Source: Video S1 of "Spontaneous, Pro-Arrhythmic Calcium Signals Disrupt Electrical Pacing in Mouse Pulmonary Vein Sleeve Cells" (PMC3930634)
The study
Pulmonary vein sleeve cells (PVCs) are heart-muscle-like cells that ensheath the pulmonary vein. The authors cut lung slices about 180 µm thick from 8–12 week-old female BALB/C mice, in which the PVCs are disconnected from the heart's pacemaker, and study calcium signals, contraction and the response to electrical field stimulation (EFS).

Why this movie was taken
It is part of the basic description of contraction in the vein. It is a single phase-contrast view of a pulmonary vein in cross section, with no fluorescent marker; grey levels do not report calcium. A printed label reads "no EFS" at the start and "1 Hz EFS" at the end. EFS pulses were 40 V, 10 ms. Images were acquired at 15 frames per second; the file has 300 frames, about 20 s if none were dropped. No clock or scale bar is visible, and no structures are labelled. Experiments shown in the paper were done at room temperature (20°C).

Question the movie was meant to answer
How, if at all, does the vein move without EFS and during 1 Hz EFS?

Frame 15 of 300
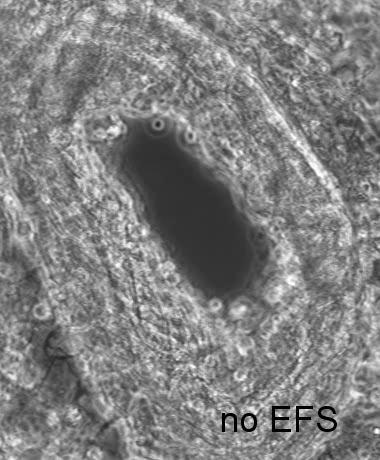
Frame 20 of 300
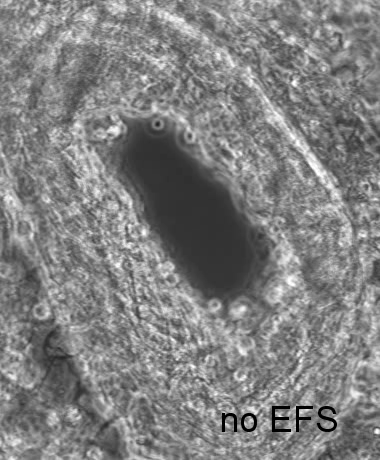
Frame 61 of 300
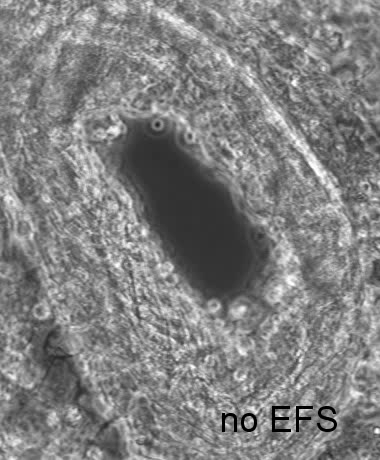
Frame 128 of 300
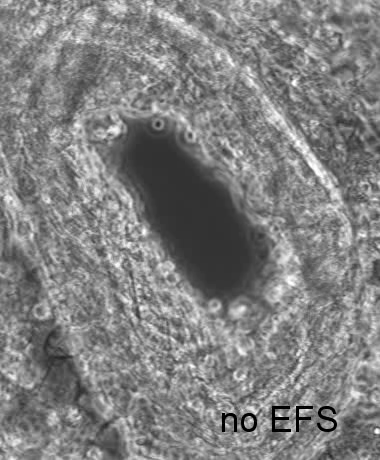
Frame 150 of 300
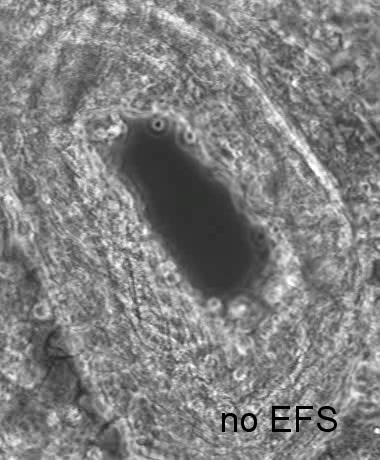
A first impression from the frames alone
One wall region twitches repeatedly without pacing, settling near the later paced interval. The frame-level notes place inward movements of the upper end near frames 25, 55, 78, 97, 119 and 141. The gaps are 30, 23, 19, 22 and 22 frames, so the later ones are fairly even and only slightly longer than the 18–19 frames between paced beats. Scattered random release from many cells would not be expected to give one site such even repeats. A few coupled PVCs may share a rhythm set by store refilling or by local automaticity, yet fail to recruit the sleeve. Pulmonary vein sleeves are known sources of ectopic atrial activity, so a local repeating focus that does not spread would matter. Six events is a small sample, and the period is inferred.

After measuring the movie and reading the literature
Vein wall patches twitch by themselves before pacing
Before any pacing, the upper end of this mouse lung vein really does twitch six times, but other parts of the wall move at other times, a steady rhythm cannot be proved from so few twitches, and the authors already describe such patchy spontaneous beating.

Pulmonary vein sleeve cells are heart-like cells that can release stored calcium without a signal from the heart. The first reader saw one end of the vein twitching before pacing and suspected a small pacemaker with an even beat.

The test that the claim needs went against it. In the top sector, the repeat in wall position is no stronger than smooth random noise would often give (p = 0.40), and none of eight sizeable wall sectors passes correction for eight tests. An earlier measure at the top wall agreed: about one in five rhythm-free traces does as well. A rhythm is therefore neither shown nor excluded.

The twitches themselves are real. All six listed movements are found, at frames 24, 54, 77, 97, 118 and 141, each 0.7-1.4 pixels, while lung in the lower-left corner moves by a few hundredths of a pixel. They are not locked to the video's compression cycle. Their half-width is like that of the larger paced twitches.

The evenness rests on leaving out small events. Large movements alone give gaps of 30, 23, 20, 21 and 23 frames; random release with a dead time does this in about 1-2% of trials. Adding the event at 107 makes such evenness unremarkable, and on one bead another at 65 is as large as a listed one. The site is also not special: 190 of 303 tiles move, and sectors peak at different times. The moving area changes from twitch to twitch, as if several cells pull on one free edge.

The likely explanation is ordinary spontaneous contraction of small cell groups. The calcium movie S2 shows local cycling that is more regular than noise overall, although 61% of boxes do not pass the strict autocorrelation cut. Published ryanodine and nifedipine figures support store release in these cells generally. Cause, voltage and coupling are untested in this vein.

The paper already reports this. It describes asynchronous, repetitive contraction ripples at 0.6-1.3 Hz and cites this video, and suggests each cell has its own periodicity. The 23-frame mean is 0.64 Hz at 15 fps, or about 0.81 Hz if the paced gap is one second, so nearness to the paced interval is unremarkable. Against a general rule, Figs 5Fi and 7Ei are labelled as no contraction without EFS.

What is left is a list of twitch times at one site in one vein. Minutes of combined calcium or voltage and motion recording, with drug block, would be needed to find a local pacemaker.

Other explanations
1. Random release with a refractory dead time, no clock: not excluded, about 50% for the timing at this site. Autocorrelation and sector tests do not reject it; large events alone give p about 0.01, but by a chosen threshold and a chosen site.
2. Quasi-periodic cycling by store refilling, as in S2 calcium: about 40% for the timing at this site. For: CV 0.17-0.18 for large events, S2, published traces. Against: small extra events and the null tests above.
3. One electrically coupled ectopic focus with action potentials: about 6%. For: top tiles peak within about 1-2 frames of each other. Against: tethering gives the same; motion field varies between events; no voltage data; under control conditions the paper finds waves mainly within single cells.
Rivals 1-3 concern timing; any may combine with several cells pulling on one free edge.
4. Drift, shake or compression: <2%.
5. Direct entrainment by pacing: rejected, as the segment is labelled no EFS; earlier pacing history is unknown.

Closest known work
PMC3930634 (source, opened): nearest. Same phenomenon, movie and frequency range, with unique periodicities proposed; left as new only the event times at this one site.
PMC5818479 (opened, selected passages): rat PV myocytes have more calcium waves than left atrium and are heterogeneous; calcium, not wall motion.
PMC6062622 (opened, selected passages): rat trabeculae in which neighbouring cells synchronise spontaneous SR release under isoproterenol and caffeine, RyR2 recovery the proposed timer; different tissue and drugs.
PMC8773798 (review, opened, selected passages): half of mouse PV preparations showed spontaneous electrical activity, constant or in bursts; no local motion in the passages read.
PMC11595185, PMC6479489, PMC11354854 (abstracts only): guinea-pig PV automaticity or repetitive calcium transients.

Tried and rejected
Keyframe artefact; stage motion; a unique site; autocorrelation as proof of rhythm; a consistent travelling direction over the top sector (fitted gradients change sign). Also withdrawn from my first draft: that the lower wall is a stronger oscillator at 26-28 frames. Single tiles reached 0.66-0.72 in autocorrelation, but with neighbouring tiles pooled no sector passes correction. S3 first-segment autocorrelations exceed 1 (short record, unbiased normalisation) and were discarded. Missing tests that cannot be run here: longer recording, simultaneous calcium or voltage, drug block of gap junctions, sodium channels or ryanodine receptors.

